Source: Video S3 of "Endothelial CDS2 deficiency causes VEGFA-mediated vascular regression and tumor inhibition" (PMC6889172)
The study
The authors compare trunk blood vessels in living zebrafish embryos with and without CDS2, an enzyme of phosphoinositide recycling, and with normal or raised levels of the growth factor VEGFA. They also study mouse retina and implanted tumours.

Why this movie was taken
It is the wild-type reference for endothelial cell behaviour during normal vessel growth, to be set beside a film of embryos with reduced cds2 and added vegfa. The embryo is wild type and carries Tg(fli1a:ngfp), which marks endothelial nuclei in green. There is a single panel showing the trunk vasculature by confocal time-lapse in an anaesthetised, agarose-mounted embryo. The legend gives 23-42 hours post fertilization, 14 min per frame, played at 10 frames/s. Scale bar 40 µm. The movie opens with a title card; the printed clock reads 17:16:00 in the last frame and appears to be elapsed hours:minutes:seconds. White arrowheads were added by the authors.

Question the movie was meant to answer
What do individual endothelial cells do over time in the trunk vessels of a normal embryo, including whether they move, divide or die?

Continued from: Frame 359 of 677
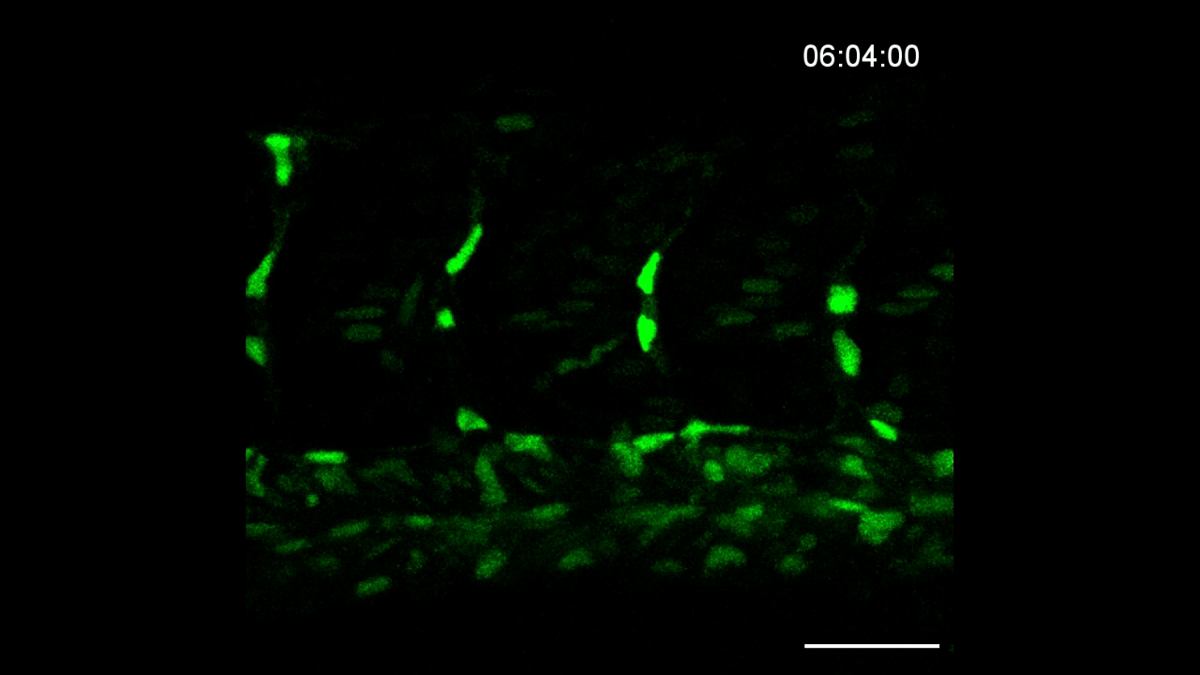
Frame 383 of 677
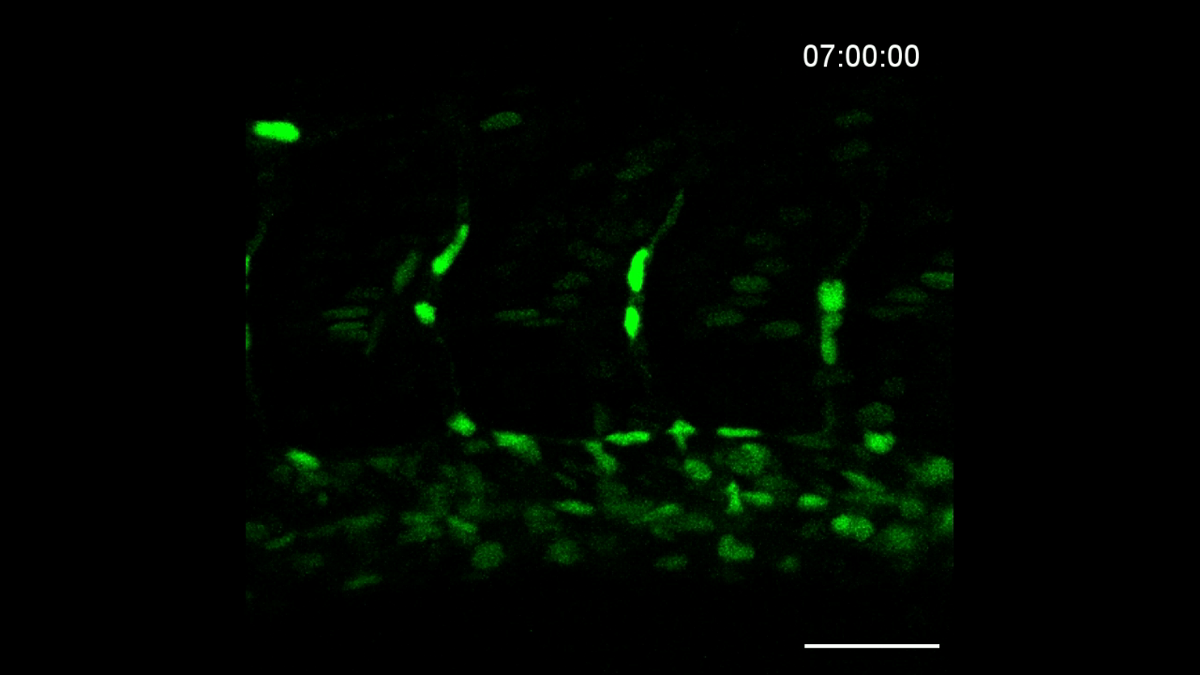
The first sprout's lead cell completes its turn into the dorsal longitudinal position. Within 14 minutes its nucleus leaves the stem and lies along the head-tail axis, then stays about 13 µm long and single, so squeezing through the branch point now fits better than division. Sending the cell body along the dorsal arms is what will let neighbouring segments connect, but no join is visible.

In the fourth sprout, the follower straightens, stretches dorsally and presses against its slow leader. Its constricted nucleus keeps its GFP, which argues for squeezing. The third sprout's leader extends a brighter dorsal process while its nucleus barely advances.

On the aortic roof, the 19 µm profile I took for one flattened daughter separates into two nuclei, probably the sisters.

The faint wavy cell seems to pass the third sprout within 14 minutes, some 35 µm if it is the same cell, supporting a myeloid identity. No sprout cell divides or fragments.

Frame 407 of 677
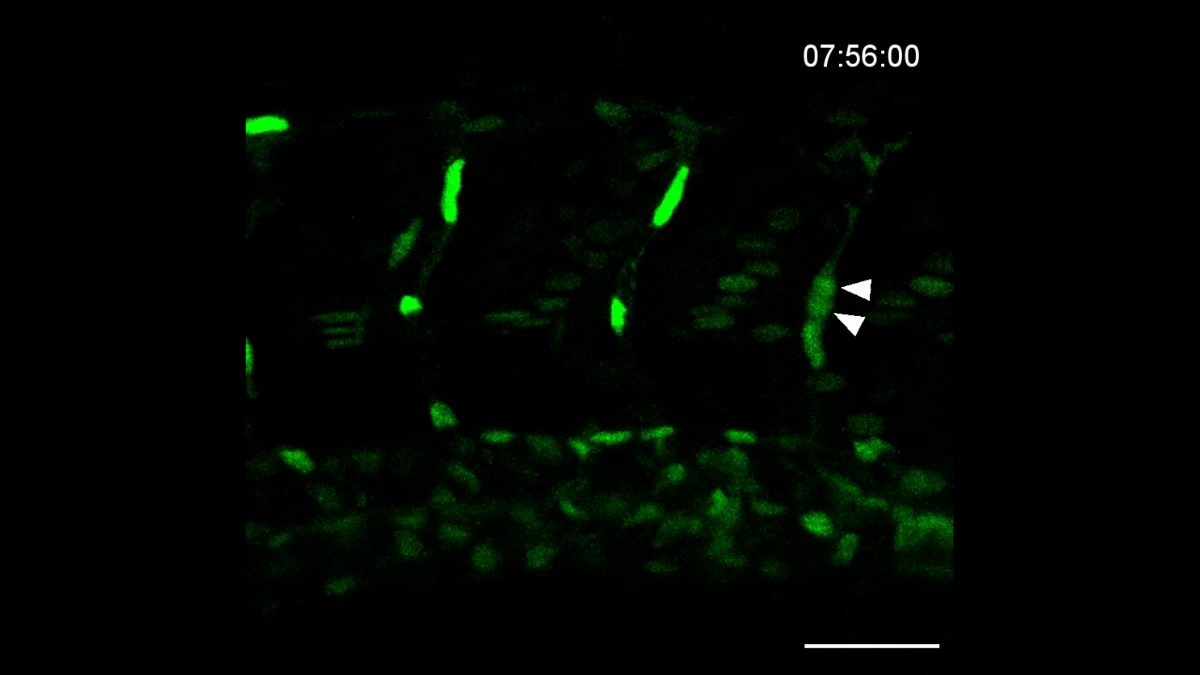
The fourth sprout's lead cell enters mitosis, making it the third sprout leader clearly caught dividing. Its nucleus is still compact at 07:28, but by 07:42 GFP has flooded the cell body, as expected after nuclear envelope breakdown. The arrowheads mark two daughters at 07:56, though diffuse GFP still blurs them. The follower keeps its own nuclear outline. Released GFP also lights a process reaching about 40 µm dorsally and ending in a fork, so calling this leader nearly stalled described its nucleus, not its front. The process probably existed already and persists through mitosis.

The second and third sprouts lengthen without division: their leaders' nuclei climb about 17 and 21 µm, while each sister behind gains only about 2 µm. Sister cells therefore take different roles, one advancing and one probably holding the stalk, with thin GFP strands bridging the widened gaps. The third leader's dorsal process now broadens at the level of the future longitudinal vessel. No sprout cell visibly dies.

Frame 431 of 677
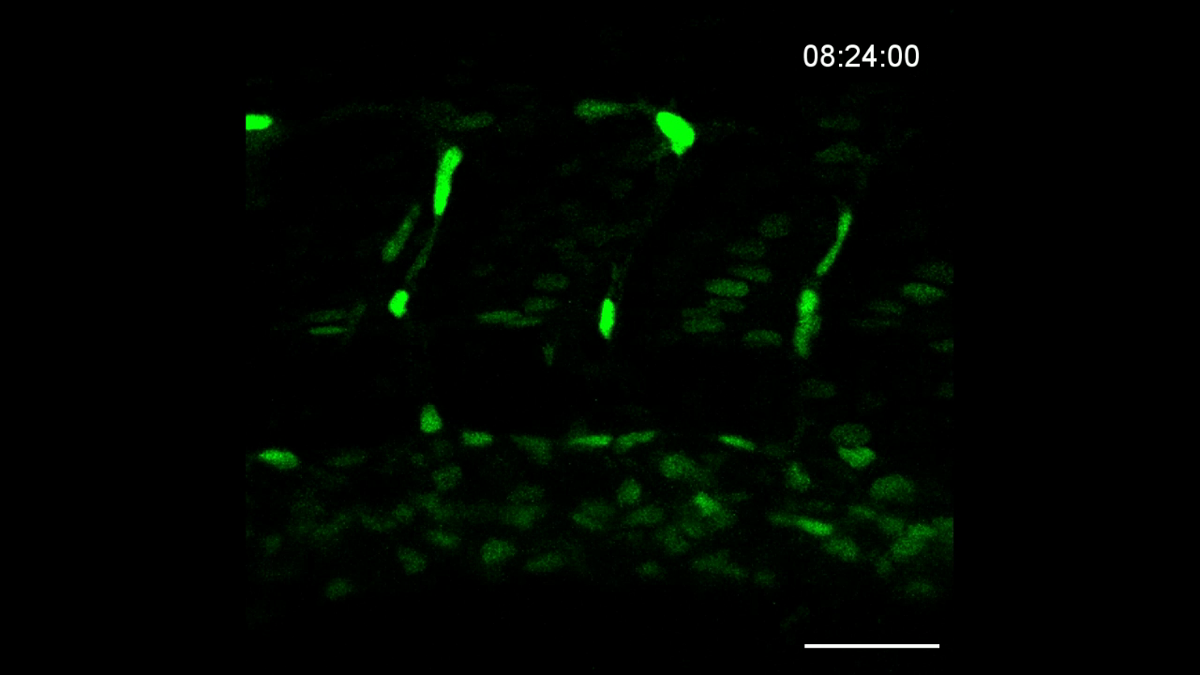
The fourth sprout's mitosis finishes, and its daughters diverge at once. By 08:10 GFP is back in two distinct nuclei and the dorsal process has dimmed, as expected when re-forming nuclei re-import the reporter. The upper nucleus becomes a thin profile about 20 µm long, while the lower stays compact against the follower. Their centres separate from roughly 8 to 19 µm, so the closing seen after division in the second and third sprouts is not a general rule. The upper daughter has probably resumed leading; its position above its sister may favour that role.

The third sprout's leader brings its nucleus to the dorsal branch point, climbing about 15 µm in the first 14 minutes and 5 µm in the next. It shortens, widens and tilts headward, as if beginning the turn the first leader made. The second leader gains only a few micrometres. Faint GFP runs between the first and second sprouts dorsally, but a join cannot be confirmed. No sprout nucleus fragments.

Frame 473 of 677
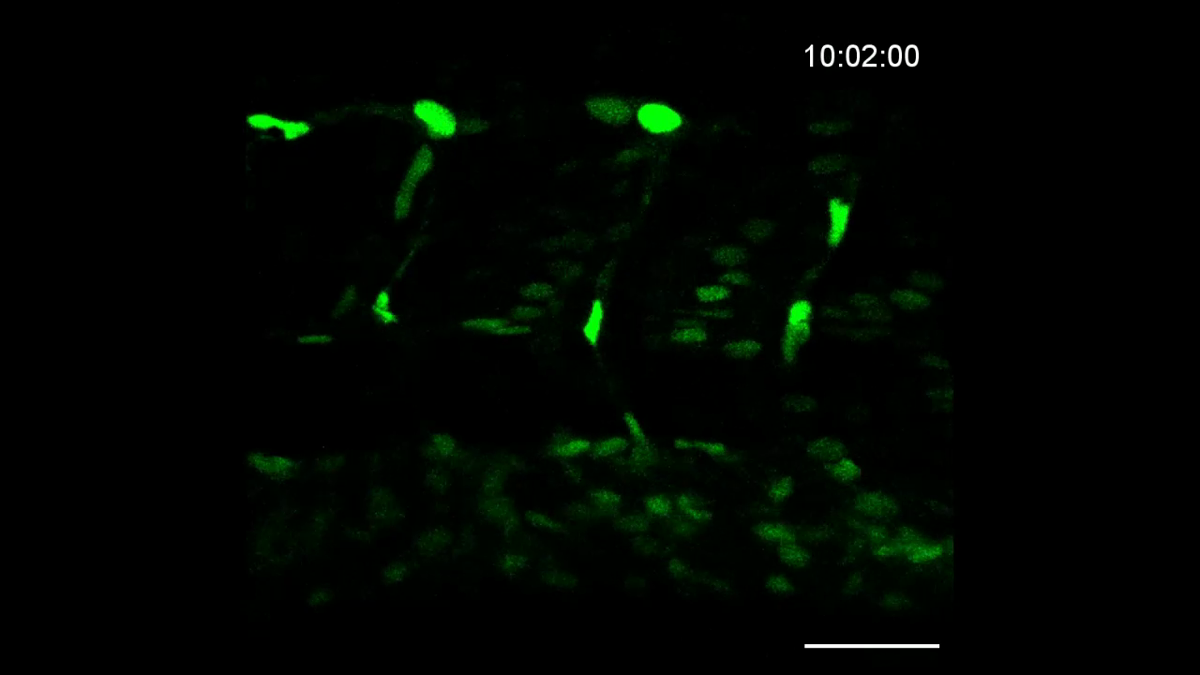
The second and third sprouts now begin turning into dorsal longitudinal vessel. The second leader's nucleus waits just below the fork for about an hour, bends and narrows, then climbs roughly 13 µm in the last 28 minutes and arrives as one compact oval. This burst-like passage fits squeezing through a branch point rather than division. The third leader's nucleus settles along the head-tail axis. A nucleus from the first sprout stretches tailward, and faint GFP spans the gap to the second leader, so these cells have probably made contact, though junctions are invisible.

A dim nucleus beside the second sprout, one of the pair from the early dim division, rises about 18 µm to just below the fork while its partner stays beside the trailing nucleus. It may be climbing the opposite side's vessel rather than joining this one.

The fourth sprout's upper daughter shortens yet climbs about 8 µm, while its sister stays behind.

At the third sprout's foot, a large round nucleus just beneath the aortic roof disappears as a slender one rises obliquely through roof level by 10:02, probably the same nucleus squeezing up. It could be an aortic recruit or an early venous sprout; venous sprouting starts at about 30–32 hours post fertilization (PMC6737902), close to this stage. The second sprout's basal cell falls back again.

The second sprout's trailing nucleus becomes bent and two-lobed, so fragmentation cannot yet be excluded.

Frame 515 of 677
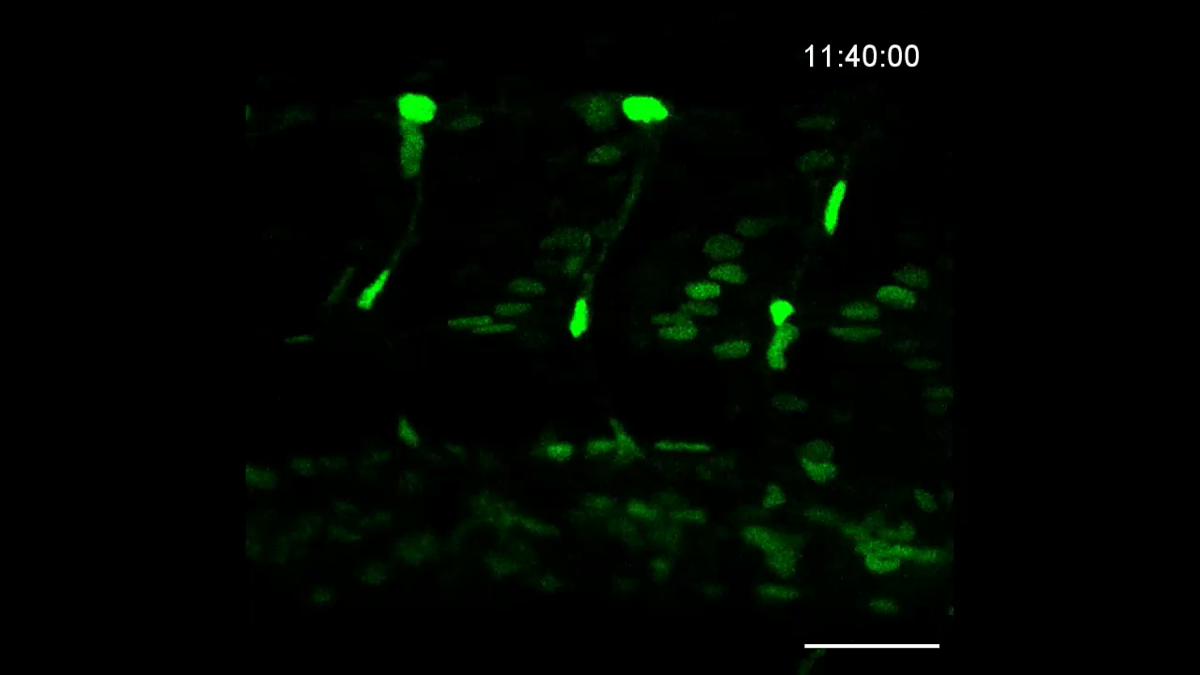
The trunk vessels are now mostly consolidating, as cells settle into position and no division is visible. In the second sprout, the trailing nucleus I feared might be fragmenting becomes one smooth spindle about 13 µm long, aligned with its GFP-filled strand. That makes it a living cell deformed by tension or squeezing, not a dying one. Its leader and the third stay at the dorsal branch points, probably as junctional contacts and the vessel roof limit further climbing. The first sprout's dorsal nucleus slides headward out of view; the faint link to the second leader becomes hard to see, so their contact remains unproven.

The fourth leader still migrates in bursts: its nucleus stays about 28–30 µm from its sister, then thins and moves to about 35 µm in the last 14 minutes, while the sister stays behind.

At the third sprout's foot, the slender nucleus fails to climb, weakening the venous-sprout idea. Near the second sprout's foot, a spindle-shaped nucleus rises slightly above the aortic roof, perhaps the basal cell trying again.

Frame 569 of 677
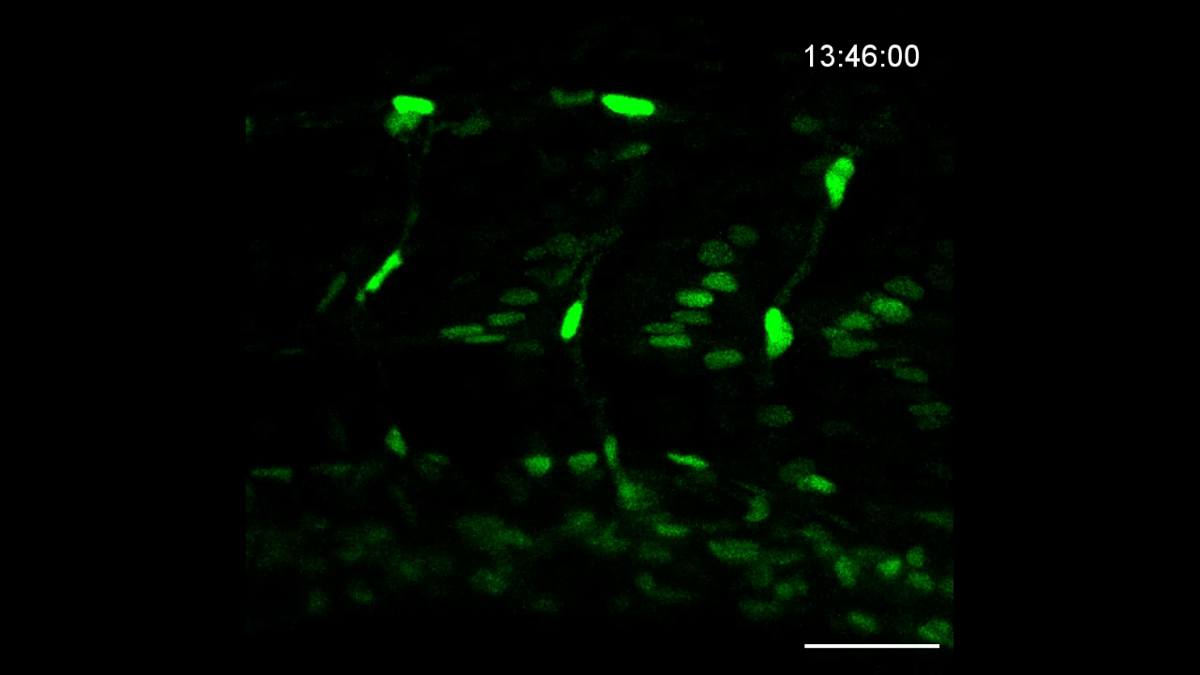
The trunk vessels now rearrange cells without dividing, and a new cell pushes at the aortic roof from below. In the fourth sprout, the follower slides up beside the leader's compact sister, so two nuclei that were end to end overlap side by side. From other work, such pairing helps turn single-file sprouts into multicellular tubes; lumens are not visible here. At the second sprout's fork, the leader's nucleus slides about 13 µm tailward into the other arm by 12:22, then returns by 13:04, so it can still shuttle at the junction. The dimmer nucleus beside it may lie in the opposite side's vessel, so an exchange of places between the two is not shown.

Beneath the third sprout, the slender nucleus leaves the roof. A GFP-filled path leads obliquely downward from 12:36, and by 13:18 only a thin strand remains above the roof, with one rounded nucleus about 12 µm below. That nucleus then tapers upward, and by 13:46 forms an hourglass with one lobe at the roof and a larger one beneath, its strand running up to the sprout's trailing nucleus. This fits one nucleus squeezing upward rather than two daughters. It revives the venous-sprout idea I had weakened, though a remodelling aortic recruit remains possible.

The fourth leader climbs roughly 10 µm and its nucleus becomes shorter and creased, with its GFP retained, so division is not evident. No vessel nucleus clearly fragments.

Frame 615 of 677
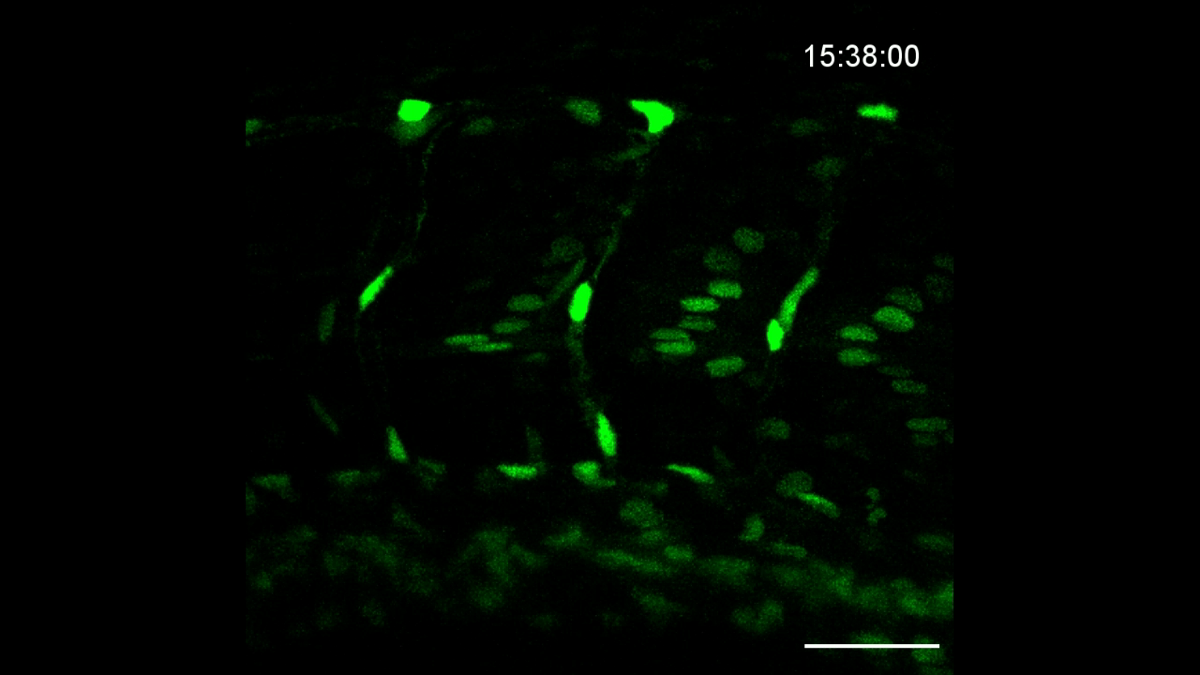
The trunk vessels complete the dorsal turn in the fourth sprout, while the cells behind change order. The fourth leader's nucleus, poised below the branch point at 13:46, moves about 17 µm dorsally and tailward by 14:00. It then bends and narrows, and lies along the head-tail axis by 15:38, another fast squeeze without mitosis.

In the stem, the dimmer nucleus, probably the follower, starts below the leader's compact sister, passes alongside for about an hour, and stretches out ahead by 15:38. Cell rank is therefore not fixed, and their overlap was at least partly overtaking rather than stable pairing.

At the third sprout's base, the hourglass nucleus finishes passing the aortic roof: its upper lobe more than doubles by 14:14 as the lower one empties through a thin neck, and it brightens inside the stem by 14:42, joined by a broader GFP-filled strand to the cell above. A dim round nucleus stays below. The cell entered from beneath the roof, which suits a venous sprout, but no link to the vein is resolved. Below the second sprout's trailing nucleus, two thin parallel strands about 5 µm apart run toward the aorta, possibly the walls of an opening lumen. The third leader's nucleus bends into its stem.

Small fragments appear near the aortic roof, tailward of the fourth sprout, at 15:38, perhaps a dying cell or a lobed myeloid nucleus. No sprout nucleus fragments.

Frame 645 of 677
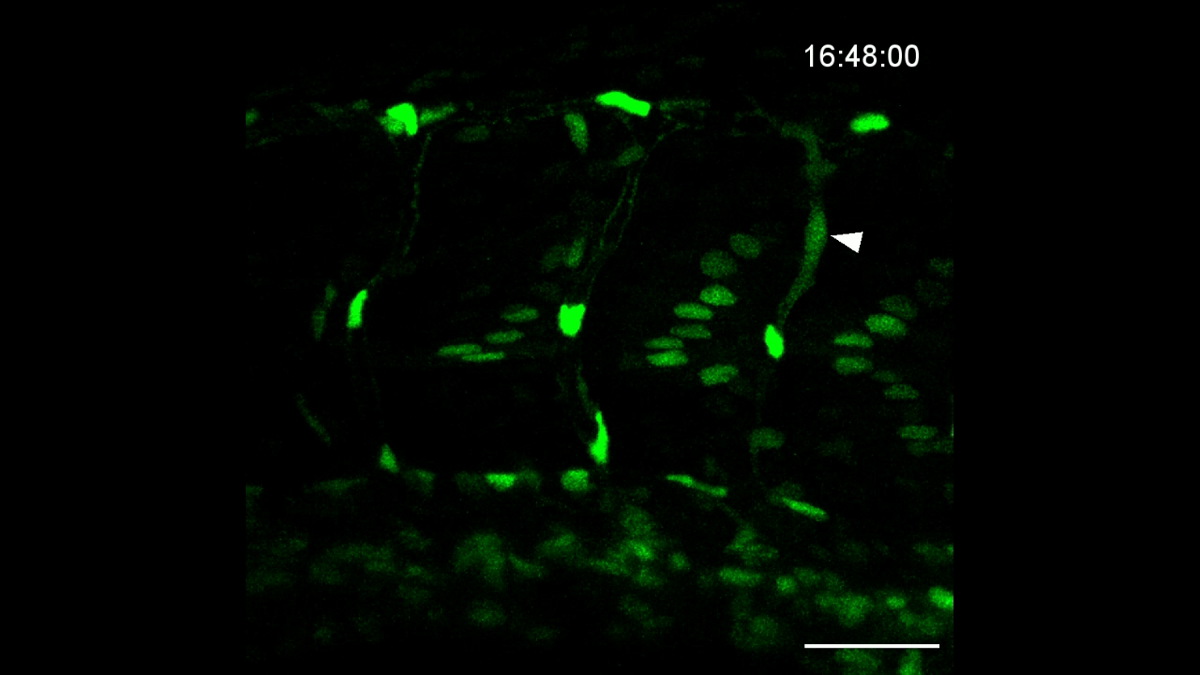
A cell in the stem of the fourth sprout enters mitosis, the first division I have seen since this sprout's leader divided. It is probably the old follower that overtook the leader's compact sister. Its nucleus stays a spindle about 19 µm long until 16:20, thickens by 16:34, and by 16:48 has lost its outline as GFP floods the cell body (arrowhead), as expected when the nuclear envelope breaks down. The lit cell spans over 50 µm, from beside the sister to the dorsal vessel, where it bends headward. It therefore starts dividing while extended in the vessel. No daughters are visible yet.

The third leader draws its bent nucleus out of the stem by 15:52 and shifts headward, while its sister shortens and becomes blocky with GFP retained. Above that sister, two parallel strands about 4 µm apart become clearer, possibly bordering an opening lumen. Faint dorsal strands nearly link neighbouring segments.

The fragments near the aorta are gone by 15:52, leaving cell death unproven.

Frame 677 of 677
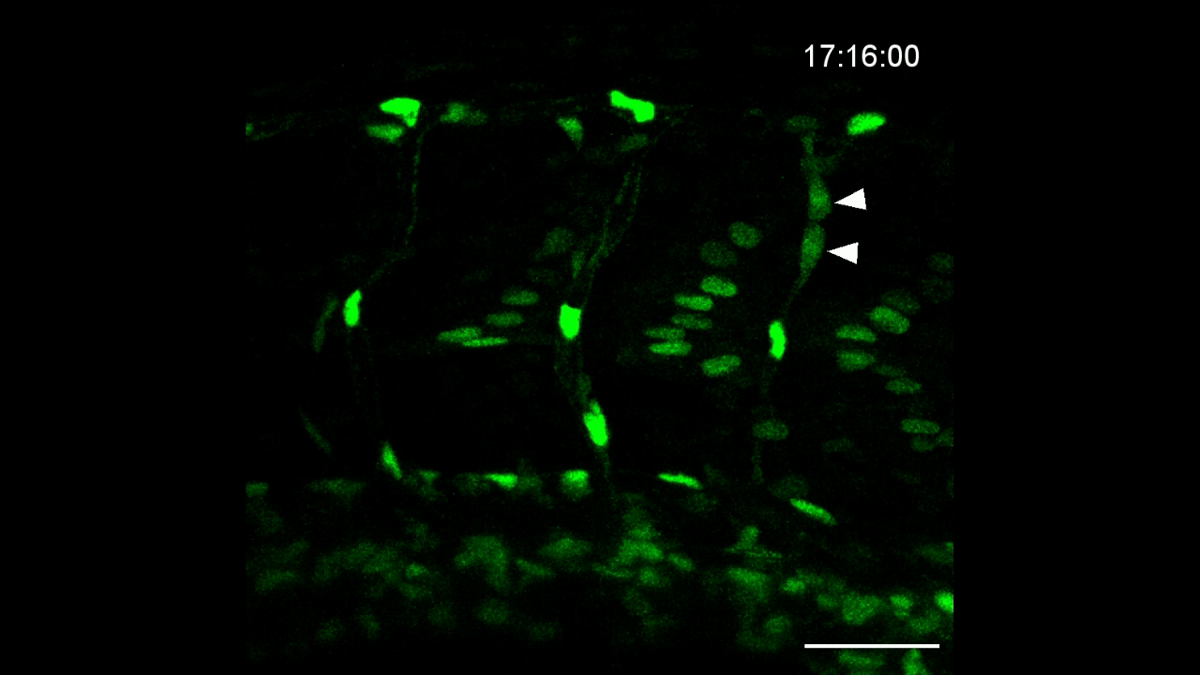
The dividing cell in the fourth sprout produces two daughters without leaving the vessel. By 17:16 its released GFP has gathered into two masses about 14 µm apart along the stem (arrowheads), while the cytoplasm between its lower end and the leader's compact sister thins. The masses are still dim, so the re-forming nuclei are probably only beginning to re-import the reporter. Strands still reach the sister below and the dorsal vessel above, so dividing adds a cell while keeping the sprout continuous.

In the third sprout, the basal nucleus shortens and rises about 4 µm, trailing a strand toward the aorta. The paired strands above its neighbour persist, which modestly supports an opening lumen.

Over 17 hours, normal endothelial cells migrate in bursts, change rank, sometimes retreat, and divide along the vessel axis; no vessel cell clearly dies. This fits intact survival signalling, but CDS2's role needs the cds2-deficient comparison.

